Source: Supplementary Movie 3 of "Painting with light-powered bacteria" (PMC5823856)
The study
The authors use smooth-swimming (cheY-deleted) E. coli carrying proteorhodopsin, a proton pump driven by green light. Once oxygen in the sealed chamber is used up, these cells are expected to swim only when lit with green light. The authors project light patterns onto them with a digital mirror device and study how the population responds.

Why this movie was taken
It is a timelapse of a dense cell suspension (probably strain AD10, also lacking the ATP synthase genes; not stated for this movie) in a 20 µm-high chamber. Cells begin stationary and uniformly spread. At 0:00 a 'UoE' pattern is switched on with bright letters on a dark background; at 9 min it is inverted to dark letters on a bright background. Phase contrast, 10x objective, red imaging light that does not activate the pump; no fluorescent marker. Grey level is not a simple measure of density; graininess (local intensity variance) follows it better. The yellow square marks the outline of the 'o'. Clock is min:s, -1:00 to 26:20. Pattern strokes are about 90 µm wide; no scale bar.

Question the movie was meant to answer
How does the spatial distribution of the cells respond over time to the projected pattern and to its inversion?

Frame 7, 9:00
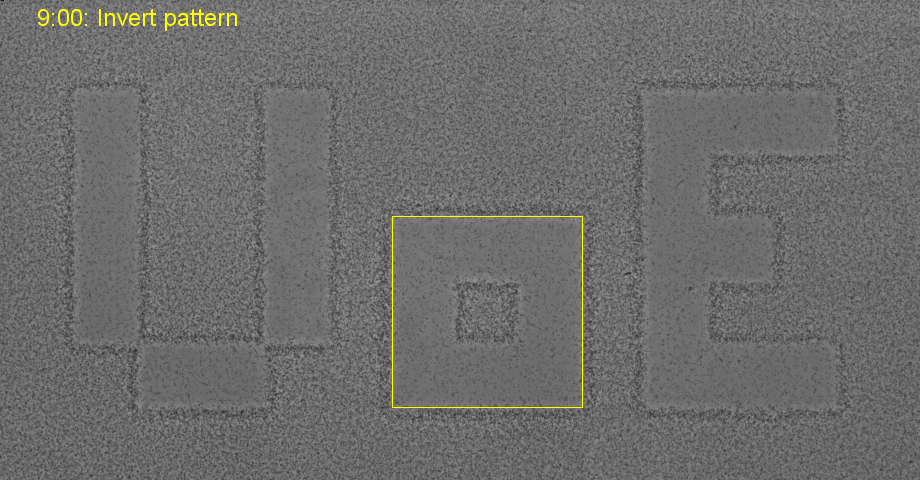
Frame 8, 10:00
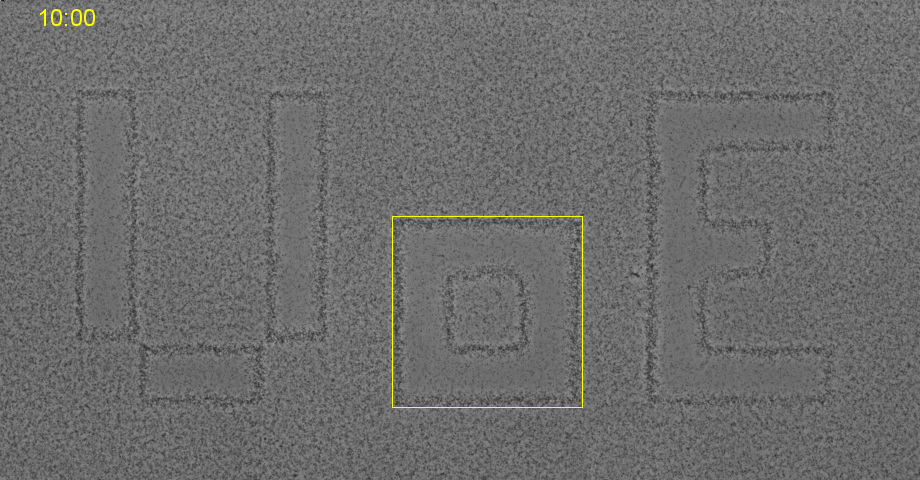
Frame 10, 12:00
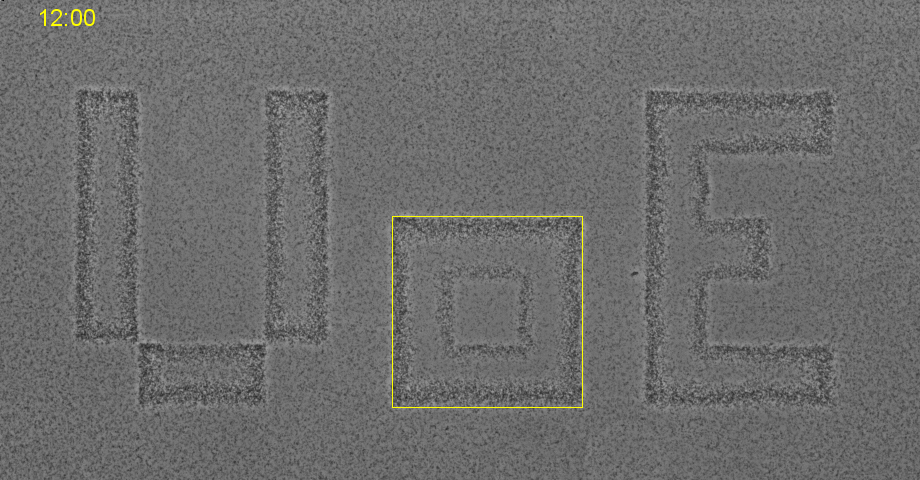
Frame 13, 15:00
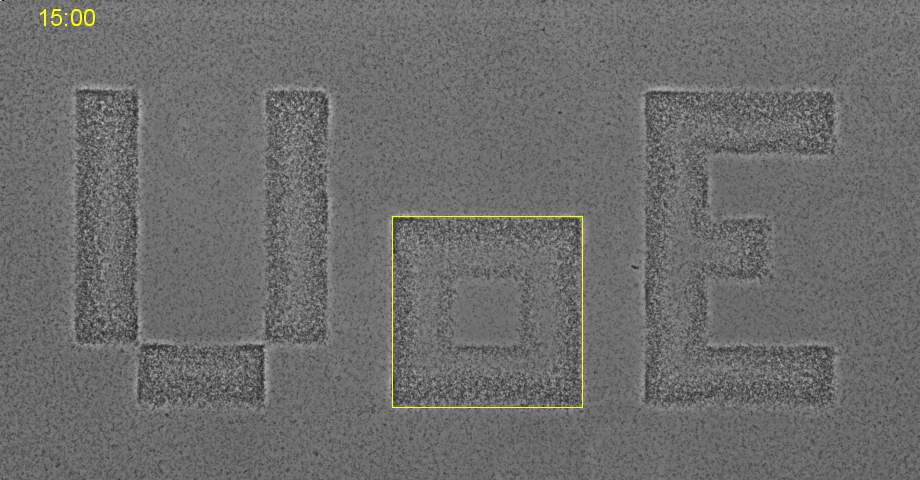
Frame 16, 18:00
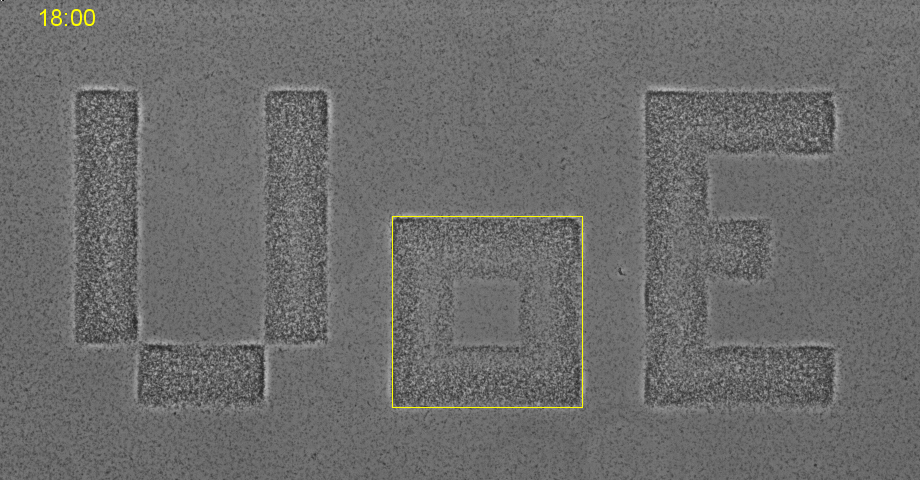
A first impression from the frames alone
Dark strokes fill to their centre much faster than stalled cells can diffuse. Seen: after inversion the inner rims thicken each minute, grain appears in the cores by 12:00, and the opposing rims of the U largely merge by about 15:00. Known: the notes put stalled-cell diffusivity at about 0.04-0.1 µm²/s, enough for only several µm in that time, while a stroke core lies about 45 µm from an edge. Some other transport must carry cells inward. Inference: candidates are arrivals pushing stalled cells, swimmer-driven flow, a slow-stopping subpopulation, or green light scattered inward by the dense rim so that 'dark' cells keep swimming slowly. The last would be a feedback in which the accumulated cells change their own light map.

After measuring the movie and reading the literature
Dark strokes fill inward; likely coasting arriving swimmers
After the light pattern is inverted, bacteria fill the newly dark letters inward over several minutes; the paper already plots this filling in a strip, and its own stopping curves suggest that swimmers coasting into the dark could be enough to explain it.

What is untested comes first. No cell was tracked, the green light inside the strokes was not measured, and nobody switched the background off mid-filling. My diffusion fit, which first suggested that stopped cells are stirred by swimmers, failed its control: on synthetic data, a true D of 0.1 µm²/s with a 25 µm stopping depth is returned as about 2. I have therefore withdrawn that as the leading mechanism.

The filling itself is real. When the lit, emptied letters go dark, graininess rises in 11 of 11 stroke cores; in ten of them from 30-37 at 9 min to 192-353 at 15 min. The left arm's front is about 20 µm deep after one minute and about 40 µm after four. In 5 of 5 strokes the zone of greatest gain moves inward over the first three minutes. The E spine fills more slowly than the first reader says. All this is one field and one inversion.

Resting cells do not spread like this: outer rims before inversion spread at about 0.1-0.3 µm²/s. So the first reader is right that diffusion of cells parked at the rim is too slow. But cells need not park at the rim. The paper's Fig. 1b,c shows that after light-off AD10 drops to about 4 µm/s within a second and then keeps a slow tail for tens of seconds. I infer coasting of roughly 20-35 µm, so swimmers can deliver themselves deep into a stroke whose centre is 45 µm from an edge. Against this, fixed-depth models still fit better with D of 1-2 than 0.1 (rms 33 vs 51), although a compressive readout narrows the gap.

Minute-to-minute texture correlation rises in 11 of 11 cores, from 0.00-0.20 to 0.56-0.83, as the lit background empties. This could mean stirring that stops with supply. It could equally mean new arrivals, crowding or settling: sparse lit strokes also score only about 0.17, and control patches fell as low as 0.19 early on.

Stray or scattered light looks unlikely. In Movie 1, stalled cells 11-22 µm outside lit edges match far-dark cells at 6 of 6 places, and strokes freeze as they become denser. It is not excluded, because lighting differs after inversion.

The paper plots the filling in a strip and fits D=0.74 µm²/s, above the 0.3 its authors quote for free cells. What remains new is small: the texture freezing, cause unknown.

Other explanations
(a) Arriving swimmers also stir and carry cells already stopped: about 12%. For: fits prefer D=1-2; texture freezes in 11 of 11 cores as the lit background empties; in Movie 2 the rim decorrelates more than the core at 6 of 6 U edges, 0.26-0.62 vs 0.69. Against: freezing also coincides with rising density and ageing; new arrivals alone change texture; outside lit edges in Movie 1 any extra motion stays within about 11 µm.
(b) Freshly stopped, unsettled cells diffusing freely, plus readout compression, as main cause: about 15%. The authors give D=0.3 µm²/s for free cells, less near surfaces and at high density. Fits at D=0.3 and cap 450 are near the best. Against: 37-43 µm in 4 min is far beyond sqrt(2Dt)=12 µm, so deep arrival is still needed.
(c) Stray or scattered green light, including the proposed feedback: about 10%. Against: at 6 of 6 places 11-22 µm outside lit edges in Movie 1, stalled cells match far-dark cells (0.84-0.88 vs 0.87), and texture freezes as density rises. Not excluded: that control has letters lit and lasts 40 s, whereas after inversion strokes are surrounded by light; crowding could hide residual swimming.
(d) Jammed arrivals pushing others inward: about 3%; the paper gives about 1.1% body volume at OD 8 and room to overtake.
(e) Drift or display scaling: not supported.

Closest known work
PMC5823856 (source, opened): same filling, quantified in a strip; the difference here is only per-stroke counts, a same-movie stalled control and texture freezing.
PMC6534614 (passages read): same bacteria, density-speed law at steps and stripes, swimmers' D_eff about 10^3 µm²/s; no filling front in the passages read.
PMC6092124 (passages read): slow speed memory (35 s, 59 µm) blurs density patterns in another strain; the same kind of explanation as coasting, applied to steady patterns; expects unc deletion to suppress the slow part.
PMC9117307 (abstract only) and PMC11509676 (abstract only): optical feedback control; enhanced motion of passive colloids among swimmers.
Left as new: at most the minute-scale freezing of texture, without a shown cause.

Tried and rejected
Reading apparent D as mobility of stopped cells: rejected by synthetic control. The first report's smooth decline of D: too tidy, late values run 0 to 9 between strokes; long-interval fits gave 3, 3, 5, 14, 0.05. Stopping depth from profiles: ran to the 200 µm bound in all five models, often to 80 µm in the bounded fit. Decompressing the readout (cap 650 or 900) left early D mostly unchanged, so compression alone does not explain it. Movie 4 has no clock. First script failed on greyscale frames, rerun as a check. Searches 24-26, 30, 35, 36, 39 found no closer paper.

